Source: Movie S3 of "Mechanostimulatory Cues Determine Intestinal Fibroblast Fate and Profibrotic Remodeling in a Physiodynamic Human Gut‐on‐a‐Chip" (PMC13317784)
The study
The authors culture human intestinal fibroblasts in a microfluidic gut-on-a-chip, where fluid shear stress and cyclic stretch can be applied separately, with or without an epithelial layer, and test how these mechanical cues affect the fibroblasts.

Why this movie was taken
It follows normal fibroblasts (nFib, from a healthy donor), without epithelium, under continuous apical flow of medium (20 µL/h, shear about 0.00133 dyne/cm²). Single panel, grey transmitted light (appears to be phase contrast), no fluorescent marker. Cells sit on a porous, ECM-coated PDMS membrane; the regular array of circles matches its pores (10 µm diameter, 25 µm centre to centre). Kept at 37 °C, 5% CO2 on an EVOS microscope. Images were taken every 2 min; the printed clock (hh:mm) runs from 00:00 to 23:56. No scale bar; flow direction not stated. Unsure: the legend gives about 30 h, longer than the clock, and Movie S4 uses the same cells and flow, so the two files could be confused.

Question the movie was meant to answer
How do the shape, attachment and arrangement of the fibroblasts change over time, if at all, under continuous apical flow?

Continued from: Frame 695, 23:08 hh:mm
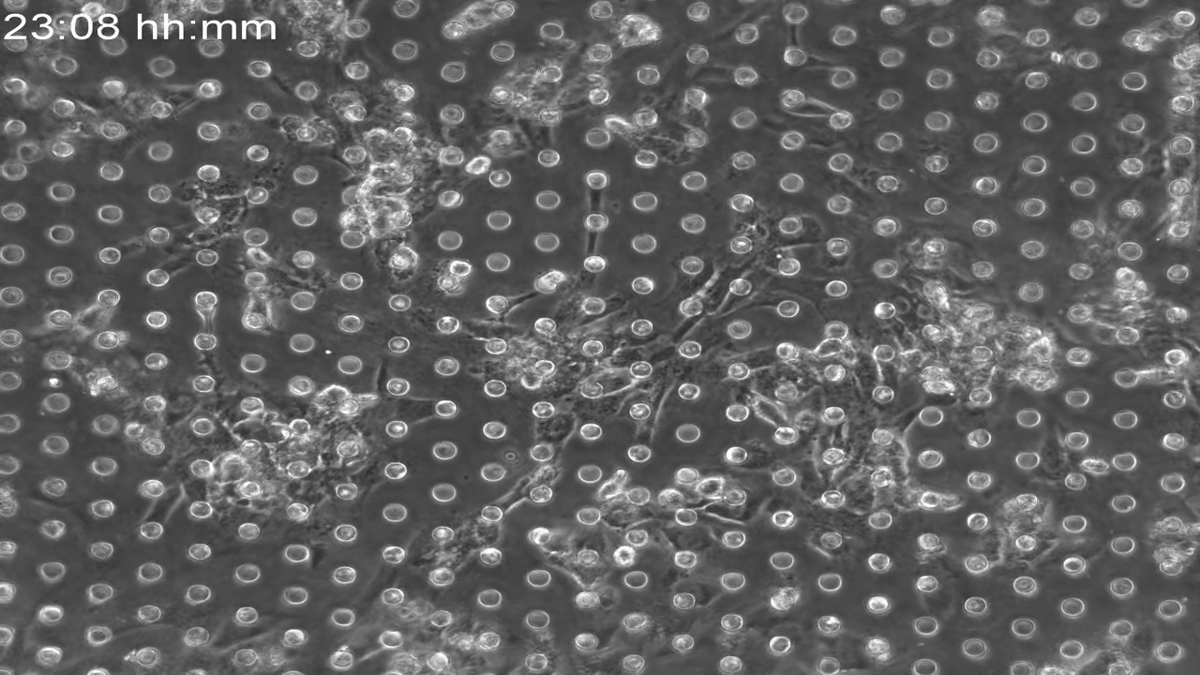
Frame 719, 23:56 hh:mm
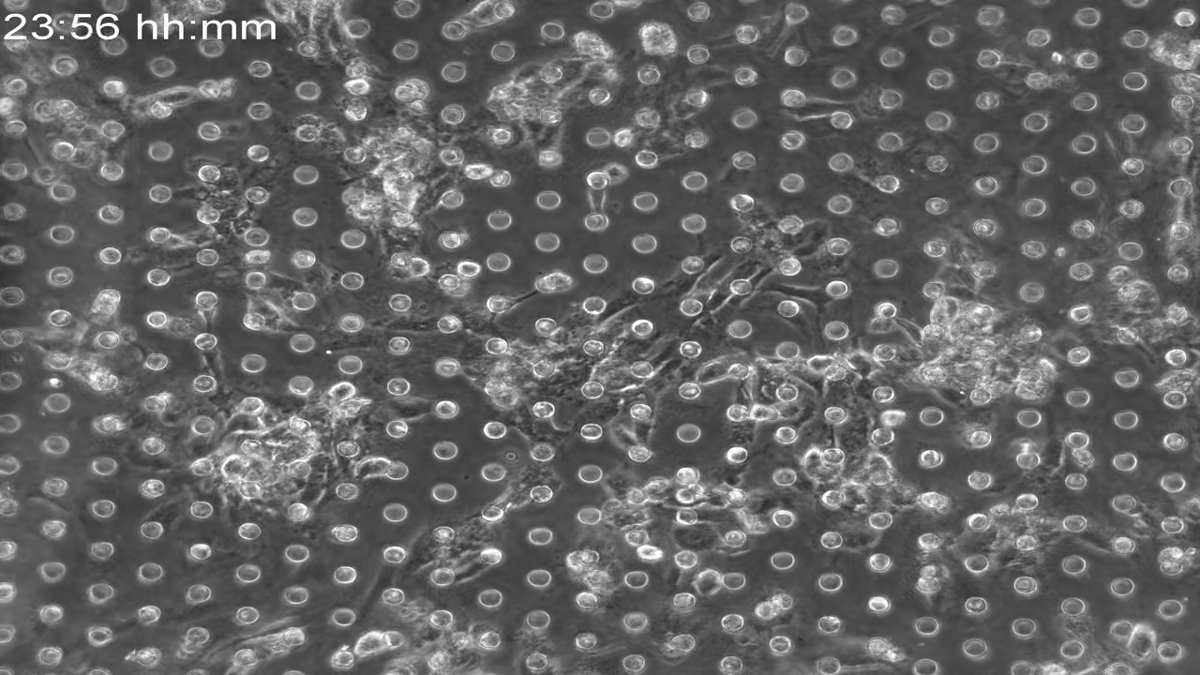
The fibroblasts end the recording by tightening across most of the field. Compact material holds near 8% of the membrane between pores until 23:44, then climbs to about 10% by 23:56. The cluster below the bare strip, the central network and the cells beneath it all contribute, whereas cell-free pores look unchanged, so this is a cell response. Such near-simultaneous contraction in twelve minutes could reflect rising actomyosin tension or a disturbance as the run ended.

Between the network and right-hand patch, cells form parallel, near-vertical strands, clearest at 23:32 to 23:40. By 23:56 most are lost, leaving a transverse chain above and a denser clump with bright, looped outlines below. Contraction toward both ends probably broke them, though respreading out of line could contribute. The taut process above the network releases its lower end by 23:24 and shortens toward its upper anchor, as a stretched cell losing one adhesion would. The cluster below the bare strip rounds into a bright mass by 23:48, and thin processes link the strip's margin to the network.

The network's diagonal spindles are most parallel around 23:40, but other links run across them. Over the day, adhesion persists and arrangement keeps changing without field-wide alignment; without a static control, shear's contribution remains unknown.

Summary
Fibroblasts hold matrix through integrin adhesions and pull on it, and on each other, with actomyosin. I infer these mechanisms from shape and motion, as no molecule is labelled. At 00:00 they formed granular patches joined by slender processes, and bright, compact material fell from 7% to 4% of the membrane between pores in the first quarter hour. Groups then repeatedly contracted, broke links and reconnected. The right-hand patch split by 07:44, rejoined by 09:24, split again by 10:28 and loosely regrouped by 11:40. Long, taut links joined the network to its neighbours at 13:44 and were gone by 15:08. The arrangement jumps twice, after 04:40 and after 17:40, by as much as roughly 40 and 15 minutes of ordinary change; recording was probably interrupted and the cells perhaps disturbed. Compact material stepped from 6% to 8% across the second jump, recovered only partly by 18:28, and reached 10% in the last twelve minutes. Shifting local balances between traction and adhesion would explain this, without requiring flow as the driver.

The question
The movie answers this partly. Shape changes continually: single cells shrink within about ten minutes and often respread, at different times in different places. Attachment largely persists: open membrane stays near 26 to 40% without steady loss of coverage, and no cell was clearly seen to leave. Arrangement shifts from spread patches (00:00) through an open mesh (06:16) and linked groups (13:44) to more compact clumps (23:56). Spindles in the central network become locally parallel, most clearly near 23:40, but field-wide orientation order never exceeds 0.08 on a scale of 0 to 1, after correcting for the picture's stretched width. That is unsurprising, as the shear is about ten thousand times below the 15 dyne/cm² that aligns endothelial cells (PMC12052130). In the companion Movie S4, with the same cells and flow, cells start clumped and gather into fewer, denser aggregates, matching its legend; an S3/S4 mix-up now looks unlikely. It is not a static control, and the flow direction is unknown, so shear's effect cannot be isolated.

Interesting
1. Compaction rises in steps (17:44, 23:44 to 23:56) on top of local cycles. Cohesion and contractility may be gaining on matrix adhesion, but the first step coincides with a break and the second with the end of recording, so handling could trigger both. I am fairly sure of the compaction, less of its cause. Logging temperature and flow, with traction force microscopy and myosin inhibition, with and without flow, would test this.

2. Single cells contract and later flatten, such as the body near the right-hand patch (01:48 to 02:56) and the cell at the bare strip (11:28 to 13:44, and again at 14:40). This suggests temporary adhesion loss rather than death. I am moderately sure, since changes in height remain possible. Labelled nuclei, a paxillin reporter and a viability dye would separate these.

3. The bare strip stays mostly open for hours despite motile neighbours (06:16 to 18:28), yet slender cells cross it from about 20:20. Permanently poor coating is therefore less likely than tension along its margins keeping cells out; I am unsure. Fluorescent matrix coating, or laser-cutting the margin, would distinguish them.

